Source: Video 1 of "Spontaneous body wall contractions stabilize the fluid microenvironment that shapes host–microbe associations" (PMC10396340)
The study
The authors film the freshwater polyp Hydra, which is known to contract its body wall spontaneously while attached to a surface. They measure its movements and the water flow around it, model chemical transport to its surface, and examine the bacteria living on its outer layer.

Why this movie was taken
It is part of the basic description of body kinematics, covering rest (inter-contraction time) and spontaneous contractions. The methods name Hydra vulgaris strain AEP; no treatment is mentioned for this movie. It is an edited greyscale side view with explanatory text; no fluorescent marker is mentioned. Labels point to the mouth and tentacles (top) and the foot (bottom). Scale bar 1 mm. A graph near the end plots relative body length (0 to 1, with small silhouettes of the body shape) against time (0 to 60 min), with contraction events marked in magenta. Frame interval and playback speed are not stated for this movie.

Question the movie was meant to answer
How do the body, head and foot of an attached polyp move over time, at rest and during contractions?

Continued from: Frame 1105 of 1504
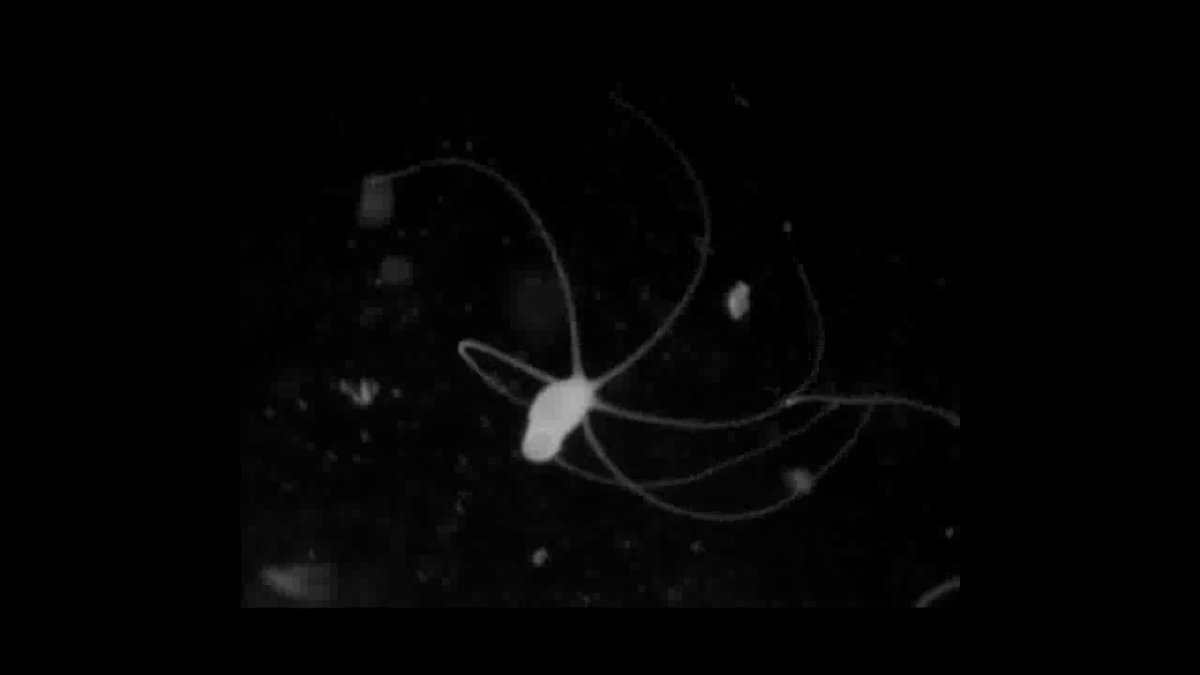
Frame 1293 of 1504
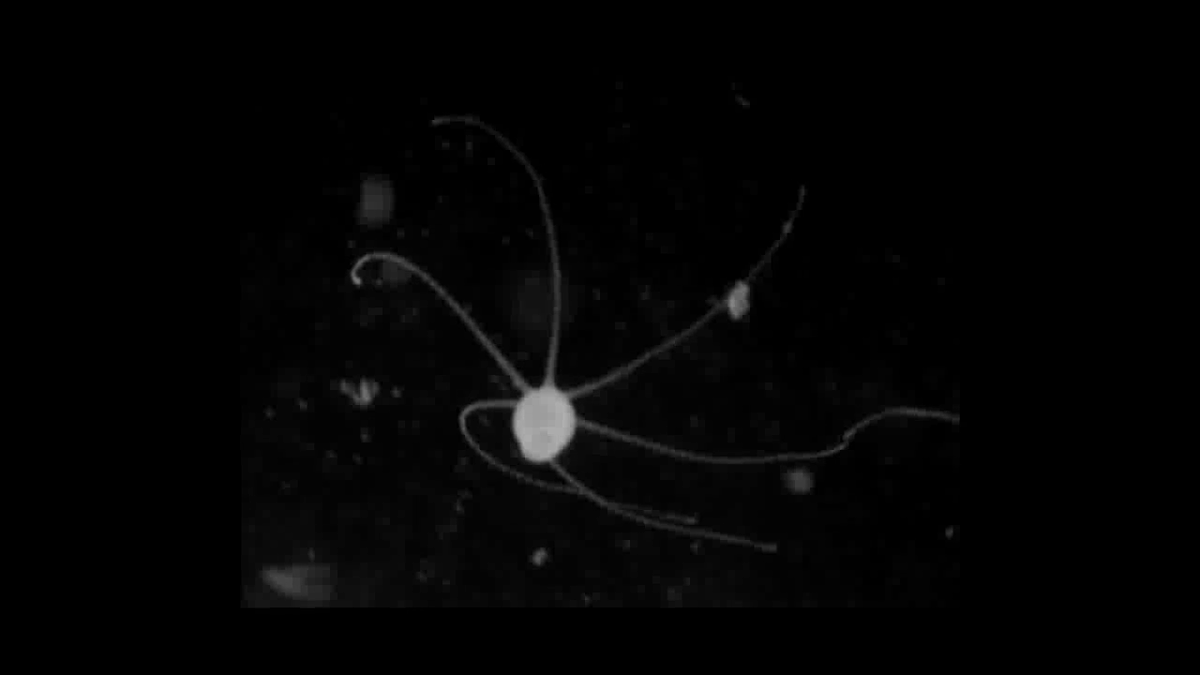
The polyp completes its contraction and settles into a compact ball over its fixed foot, again in a step. At first its apparent length hardly changes while the column pivots about the foot by 25–30°, opposite to the earlier twist, bringing the head over the disc. Then, after the midpoint, it quickly loses nearly a fifth of its length and widens by about 15% before almost stopping. This fits another nerve-driven shortening with gut fluid bulging the wall outward. However, the head is also moving over the foot, so pointing along the line of sight probably exaggerates it. No re-extension has begun, so tone is probably being held.

The twist has nearly died away. Tentacle bases turn only about 5–10° further clockwise, yet most trailing tips keep sweeping that way, so curved tentacles straighten and the folded one opens to a small terminal hook. This catching up supports water drag as the cause of the earlier lag, probably released by tentacle elasticity or muscle tone.

Most tentacles remain long, but the one near the foot looks about a third shorter and its neighbour about a quarter, through tilt or contraction of their own. In other work, tentacle muscle can pulse separately from the column (PMC8324302).

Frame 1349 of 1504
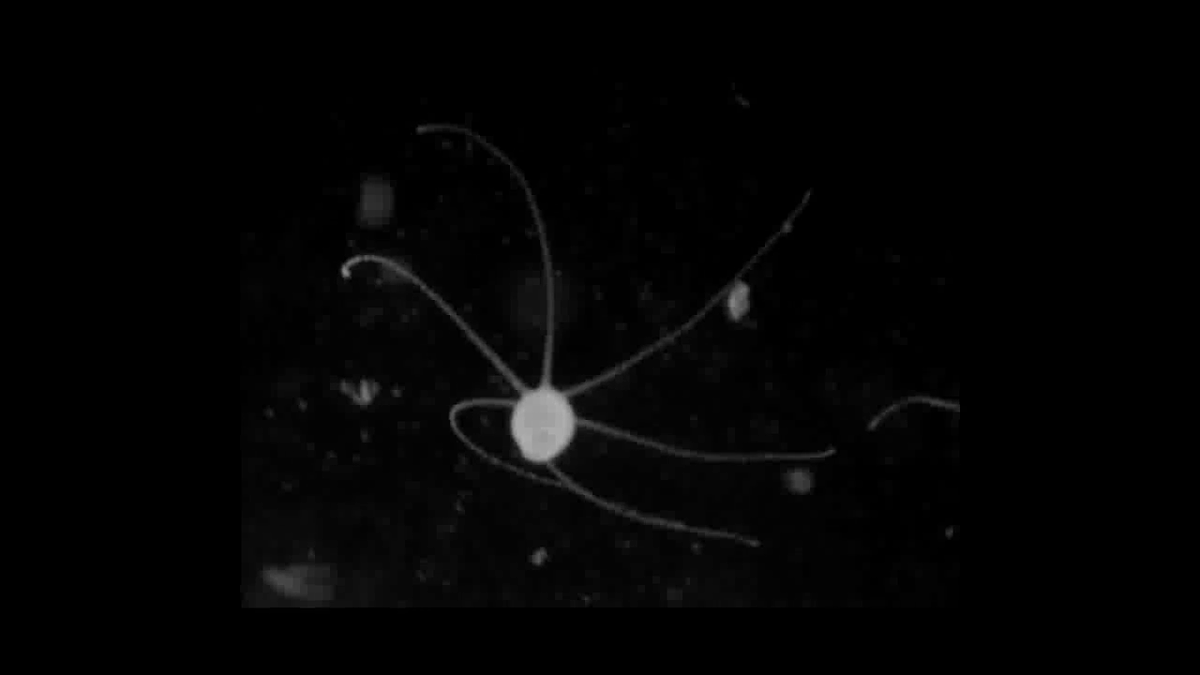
The polyp holds its contraction: the column stays a compact ball over the fixed foot, with almost no change in apparent size and no re-extension. Its longitudinal muscle is probably still active or slow to relax, although this end-on view could hide a small lengthening.

The twist is nearly spent, with the tentacle bases almost stationary, but the tentacles keep drifting slowly. Their tips move by up to about a quarter of the ball's width, and not all in the same rotational direction. Several still go clockwise, while the arched tentacle opposite the foot bends the other way. This mixture suggests elastic settling, residual flow or each tentacle's own muscle rather than crown rotation alone.

One long tentacle also parts from a filament that reaches in from outside the view, probably a neighbour's tentacle, which its tip had touched or overlapped. The gap opens gradually as both ends move, with no sudden recoil, so any sticking between them was weak.

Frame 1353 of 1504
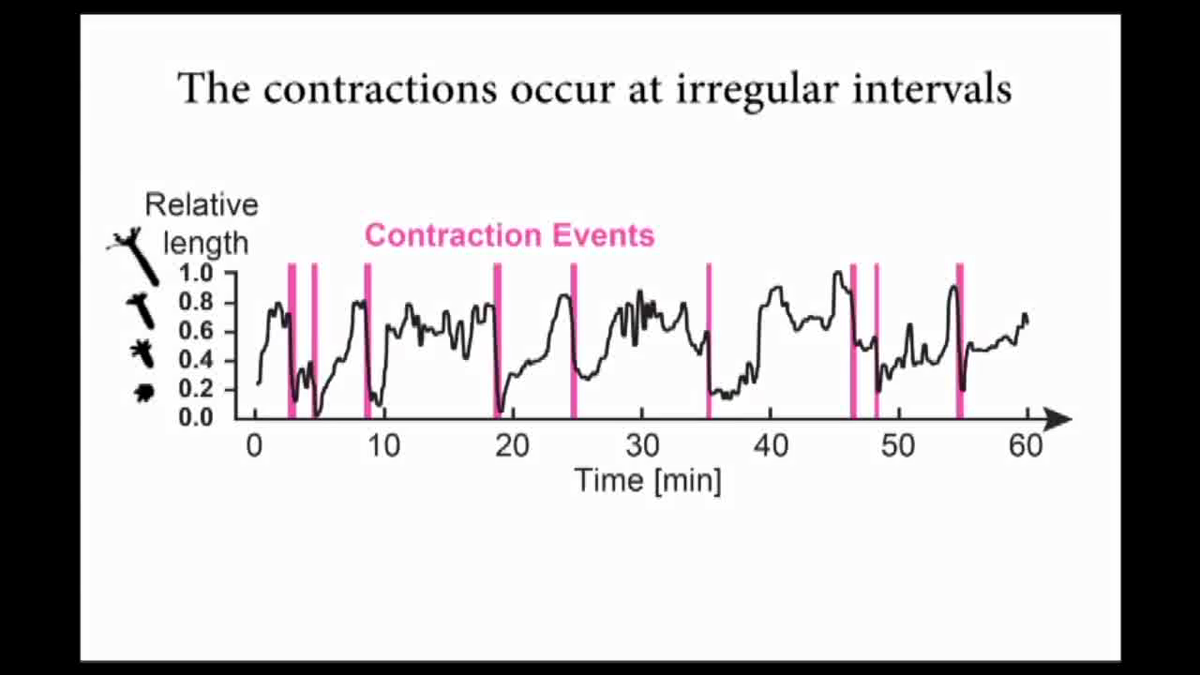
The polyp's contractions recur without a fixed rhythm. The clip ended with the animal still balled up, and the hour-long length record now shows nine marked contractions separated by roughly 2 to 11 min. Each starts with a steep fall in length, within about a minute, whereas re-extension is usually slower and uneven, from about a minute to several. Probably bursts in the ectodermal nerve circuit shorten longitudinal muscle quickly, while lengthening needs that muscle to relax and endodermal muscle to squeeze the gut fluid.

Contractions also vary in depth: some nearly reach the minimum, while the one near 46 min stops at about half length. Around 4.5 and 48 min the polyp contracts again before fully re-extending, so full length is not the trigger. After the event near 35 min it stays short for about 3 min, showing that the held ball seen earlier can persist. Between events length still fluctuates, so rest is not static, although changing tilt may contribute if length was measured in projection.

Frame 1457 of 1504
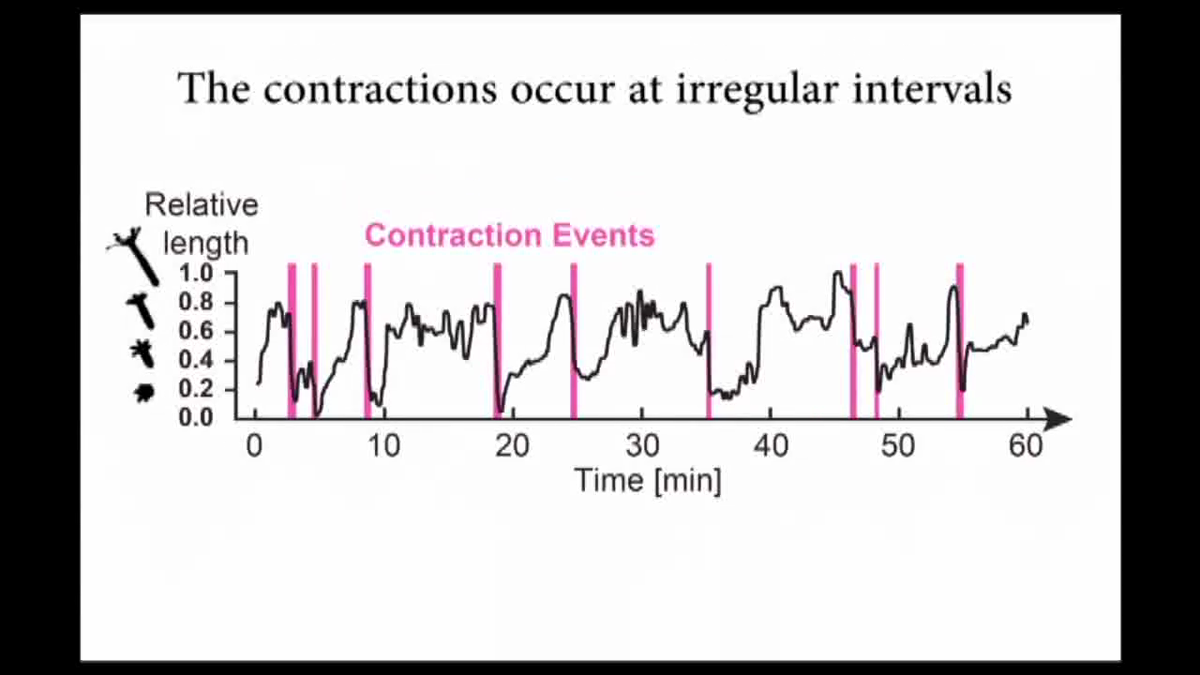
The length record does not change over this interval, so it shows no new behaviour by the polyp. It still supports recurring contractions without a fixed period: nine in an hour, averaging one every 6 to 7 min.

The polyp starts these contractions from lengths of about 0.4 to 0.9, so no single length triggers them. Marked contractions fall steeply by at least about 0.35 of the length scale. Rapid dips of up to about 0.3, as near 16 and 29 min, are not marked, and neither is a slower decline of about 0.35 near 33–34 min. Both speed and depth therefore probably separate a contraction from the smaller length changes of rest. Irregular firing of the ectodermal nerve circuit, known to pace contractions, is a likely source of the variable timing, but sensory input could also contribute. One trace cannot separate these, and it does not show whether each shortening included the twist seen from below.

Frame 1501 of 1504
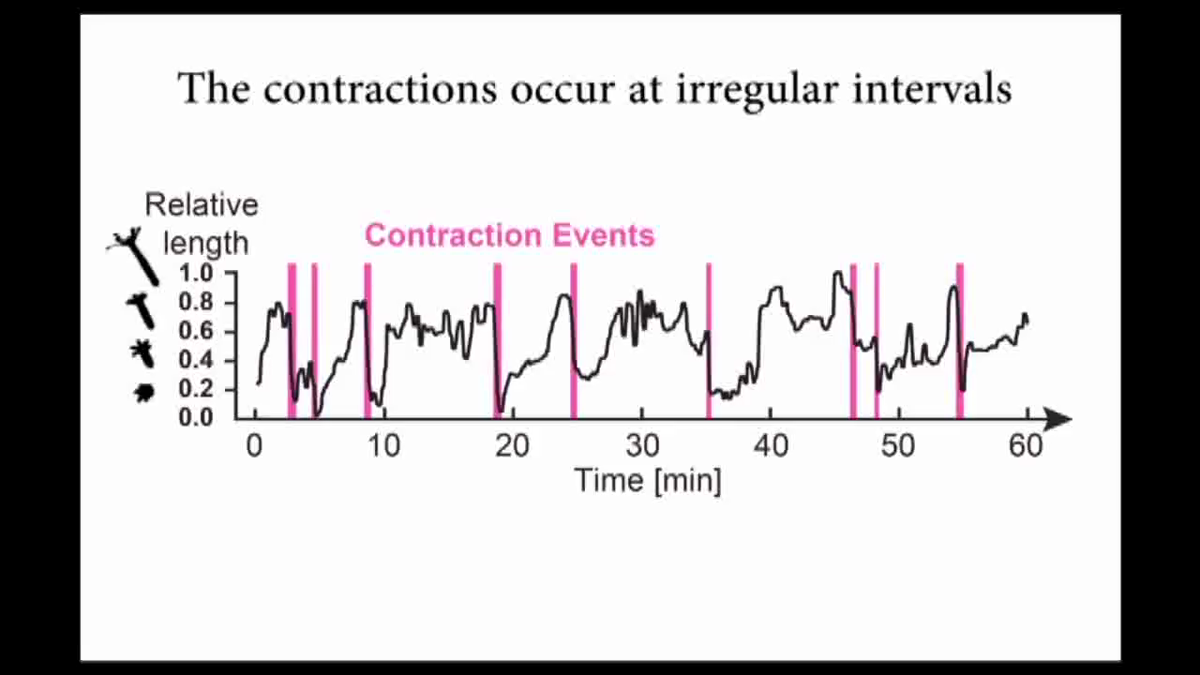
The length record is unchanged, so the polyp shows no new behaviour here. The trace ends with the animal only partly re-extended: after the last marked contraction, near 55 min, it rebounds from about 0.2 to 0.5 of its relative length within roughly a minute, then climbs unevenly to about 0.7 over the next four, dipping slightly at the end. The quick part is probably elastic recoil of the mesoglea as longitudinal muscle relaxes, and the slow part endodermal muscle squeezing the gut fluid, but length alone cannot separate them.

Taken together, the attached polyp keeps its foot fixed. At rest its head travels farthest, by slow bending; in the contraction seen from below, the head is drawn onto the foot in steps, with some twist. Such movement could stir the water around the bacteria on the ectoderm, but this movie shows neither flow nor microbes, so that link remains untested here.

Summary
A Hydra polyp is a fluid-filled tube anchored by its basal disc. From other work, longitudinal ectodermal muscle shortens it, circular endodermal muscle helps lengthen it, and nerve nets pace both. At rest (frames 13–753), the extended polyp bends over its fixed foot. The head travels about 4 mm sideways while body length stays near 5.7–5.8 mm, and the sweep slows to a creep by frame 753. Probably muscle tone differs between the flanks.

Seen from below after a cut (frames 917–1349), an extended polyp is already starting to contract. It shortens to about half its apparent length, nearly pauses, then shortens abruptly again. By frame 1105 the column has about a third of its apparent length, is 60–70% wider, and the crown has twisted clockwise as seen from the foot. The column then pivots over its foot and a smaller third step leaves it a ball by frame 1293, held to frame 1349. The tentacles mostly stay long, and their tips lag.

The 60 min length record (frames 1353–1501) shows nine contractions, about 2–11 min apart. Falls are steep; recovery is usually slower and uneven.

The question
The movie answers this partly. At rest, the foot stays fixed, the body bends at nearly constant length, and the head moves farthest (frames 13–753). In contraction, the head is drawn onto the fixed foot in steps as the column shortens and widens, with some twist (frames 917–1293). The length record shows irregular recurrence, with steep shortening and usually slower lengthening (frames 1353–1501).

It does not show a full revolution: the side view shows one sweep in one direction, which could be part of a sway. Unknown playback speed prevents real velocities from the clips, only one contraction is filmed, its re-extension is not shown, and tilt blurs true length.

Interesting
1. The resting bend is concentrated where peduncle meets gastric region (frame 389), then deepens through the lower half, including the upper peduncle, while the upper column stays nearly straight (frame 753). This could reflect one-sided muscle tone low in the body, or a more flexible zone that yields there; gravity may contribute. Confidence is fairly high for the pattern, low for the cause. Calcium imaging of ectodermal muscle, with polyps also mounted upside down, would test it.

2. The column contracts and twists while most tentacles stay long, although two later look a quarter to a third shorter. This could mean that tentacle muscle is controlled partly separately and that body muscle pulls slightly helically. Confidence is fairly high for the extended tentacles during the main shortening, moderate for the twist, since tilt may exaggerate it. Two-camera tracking of marked cells over many contractions would show whether handedness is consistent.

3. The filmed contraction proceeds in steps, with a near-pause around frame 1058, an abrupt shortening to about frame 1090 and a smaller one at about frames 1210–1246. In the record, contractions vary in depth and hold: one near 46 min stops at about half length, while after 35 min the polyp stays short for roughly 3 min. From other work, contraction bursts are volleys of pulses (PMC8324302), so pulse number and spacing may set all of this. Confidence is high for the second step, moderate for the third, which coincides with the head moving over the foot, and low for the cause. Simultaneous neural calcium imaging and 3D length measurement would test it.

